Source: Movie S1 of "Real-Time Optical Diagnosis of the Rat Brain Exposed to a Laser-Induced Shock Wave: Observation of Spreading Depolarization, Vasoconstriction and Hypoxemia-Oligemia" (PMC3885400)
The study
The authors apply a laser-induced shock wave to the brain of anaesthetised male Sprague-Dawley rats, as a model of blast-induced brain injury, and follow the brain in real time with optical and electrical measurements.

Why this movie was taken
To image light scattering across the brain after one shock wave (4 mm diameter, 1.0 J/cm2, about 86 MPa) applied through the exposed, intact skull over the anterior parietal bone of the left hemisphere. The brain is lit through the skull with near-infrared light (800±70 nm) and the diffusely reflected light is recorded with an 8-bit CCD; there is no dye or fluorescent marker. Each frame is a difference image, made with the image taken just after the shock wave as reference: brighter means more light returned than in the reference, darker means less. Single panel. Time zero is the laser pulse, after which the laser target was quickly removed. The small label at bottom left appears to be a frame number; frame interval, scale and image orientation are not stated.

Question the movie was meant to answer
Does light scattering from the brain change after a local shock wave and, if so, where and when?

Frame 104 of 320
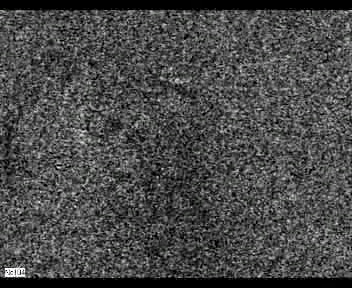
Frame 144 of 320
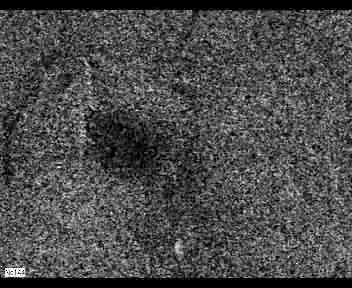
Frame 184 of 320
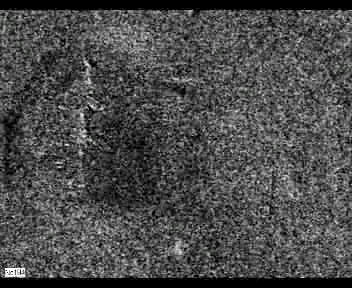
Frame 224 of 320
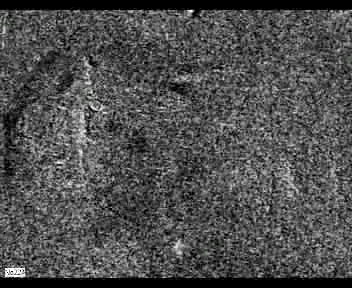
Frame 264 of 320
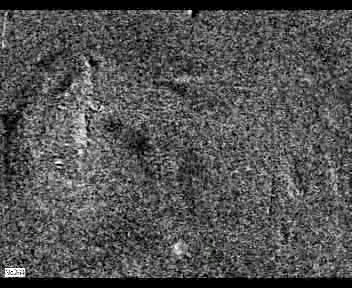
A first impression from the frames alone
Two small foci darken before the wave, sit at its origin and outlast it. Frames: the foci emerge at about 84-104, the wave grows around them (119-144), and they reappear in recovered tissue from about 210 and stay to 320. Established: spreading depolarisation starts where a critical volume of grey matter depolarises, and haemorrhage, local ischaemia or raised potassium can trigger it. Inference: the shock may not depolarise the cortex under the whole 4 mm impact area directly. It may create one or two small vascular lesions whose potassium, haemoglobin or ischaemia ignites the wave after a delay. That could explain the latency and the single wave. A skull mark, or a focus placed by chance, remains possible.

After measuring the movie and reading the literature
Two dark spots precede a brain wave
In the one rat filmed, two small spots inside the area struck by a shock wave darkened about 20 to 25 movie frames before a wave of brain depolarisation swept through, and they stayed dark after it had passed, but the movie cannot show whether they are bleeds, a first sign of the wave, or something on the bone, or whether they set the wave off.

The tests that would show what these spots are, or that they start the wave, could not be run: there is no sham movie, second wavelength, histology or repeat animal here. The one available test of ignition, wave geometry, did not favour them. What follows concerns one wave in one rat.

A shock wave through the intact skull was followed by a slow wave of altered light scattering, which the authors identify as spreading depolarisation. The first reader saw two small dark spots that came before the wave, lay at its origin and outlasted it, and proposed vascular lesions that lit it.

Both spots are real. Every frame is a difference from frame 70, whose noise is shared by the movie, so I re-referenced to frames 71-78. A blind search ranked the same two places first and second in 4 of 4 windows from 86 to 126. The lateral spot, A, darkens at frames 83-89 and the medial one, B, at 89-92; the rest of the impact circle does not fall clearly until after 113. The lead is about 20-25 frames, about as many seconds if Fig 5A is matched by eye. Afterwards the circle returns to baseline; the spots do not, and B nearly doubles in area. Both fall inside the impact circle by approximate registration.

What they are is uncertain. A keeps its size for about 20 frames, whereas a wave nucleus would have spread, so a fixed local change, perhaps extra blood, is the simplest reading. The authors saw dural haemorrhage in some rats, though little or none in the cortex and no visible dye leakage. Against it, B widens early like a wave nucleus, the midline darkens as early as A, other surface edges also persist, and gel or fluid on the skull cannot be excluded.

Ignition is untested. The fitted origin lies between the spots but also near the circle's centre. Two-spot and single-source fits tie on rms; on median error the two-spot fit is the worst of three. Only 3% of random pairs fit as well, which is suggestive at most. Movie S2 shows no such pair, 0 of 1, though its wave began away from a different, larger shock.

The paper's 57 s panel shows the spots without comment. The nearest opened paper infers a focal origin beneath closed-skull impact in mice; new here are two discrete spots that precede and outlast the wave. A multispectral follow-up by the same group could not be opened.

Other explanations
(1) The spots are the wave's own ignition points: cortex that depolarised first and recovered last, with no bleed (about 25%). For: the darkening fills in around and between them at 118-134; a lasting deficit fits prolonged local depolarisation or swelling; B widens. Against: A neither spreads nor brightens first during about 20 frames, whereas a front at 0.8-0.9 px/frame (a check fits) would travel 16-18 px.
(2) Surface cause: gel, fluid, bubbles or blood oozing in the skull where the target sat (about 20%). For: the target was just lifted from ultrasound gel; other surface features change and persist too. Against: no visible mark there in the low-resolution Fig 5A photo; the spots have no bright partner. The link to the wave origin would be coincidence.
(3) Camera or head drift across a fixed mark (below 5%): shifts are 0 to 0.3 px and give paired bright/dark edges, as at the suture (180,85), not round dark disks.
(4) Reference-frame noise (below 2%): countered by re-referencing and the blind search.
(5) Early general hyperaemia (overlaps the best explanation): the midline also darkens from about frame 82, as early as A, and the paper reports early vasodilatation. Against a purely transient hyperaemia: the surround returns to baseline while the spots deepen.

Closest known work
Nearest opened outside the source: PMC6893232 (opened at passages): closed-skull impact in mice; waves start near the impact site, and the authors infer a focal region of activation sufficient to reach threshold. Same: a focal origin under the impact. Differs: no optical spots preceding the wave reported in the passages read; microbleeds very rare (2 found). What is left as new: in 1 rat, two discrete spots that darken before the wave and persist after it.
PMC3885400 (source, opened): same movie and wave; spots visible in Fig 5A but undescribed.
PMC8177106 (opened at passages): same laser shock method; no brain haemorrhage seen at 7 days. Differs: no acute imaging of the wave origin.
PMC3197572 (opened at passages): single-arteriole rupture gives an expanding red-cell core. Same: a growing focal bleed. Differs: laser rupture in mice, cellular scale, no wave trigger in the passages read.
PMC6975192 (Kawauchi 2019, multispectral imaging after a shock wave): probably the closest follow-up; not in the open collection, so it may contain this.
PMC13607438 (search abstract only): several initiation sites of spreading depolarisation, but from seizures.

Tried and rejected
Measurements against my reading: two-spot geometry ties on rms (9.80 against 9.79 single) and is worst on median error (6.2 against 5.2 single and 4.85 disc). A small-disk contrast at A gave weak z values, between -0.7 and -3.7 at frames 79-123 and down to about -3 late, partly because the mask was off-centre and the ring lay within the spot; recentred against opposite-hemisphere disks, z is 4 to 10 from frame 86 to 128. B widens before the wave. The midline darkens as early as A. Other persistent dark edges outside the circle are as strong late in the movie. S2: 0 of 1.
Set aside: an onset for A at frames 71-80, from the reference frame's noise. 0.65 s per frame, which fits the panel times only if frame 64 were at 31 s. Drift as cause.
Not run: sham, second wavelength, histology, repeat animals.

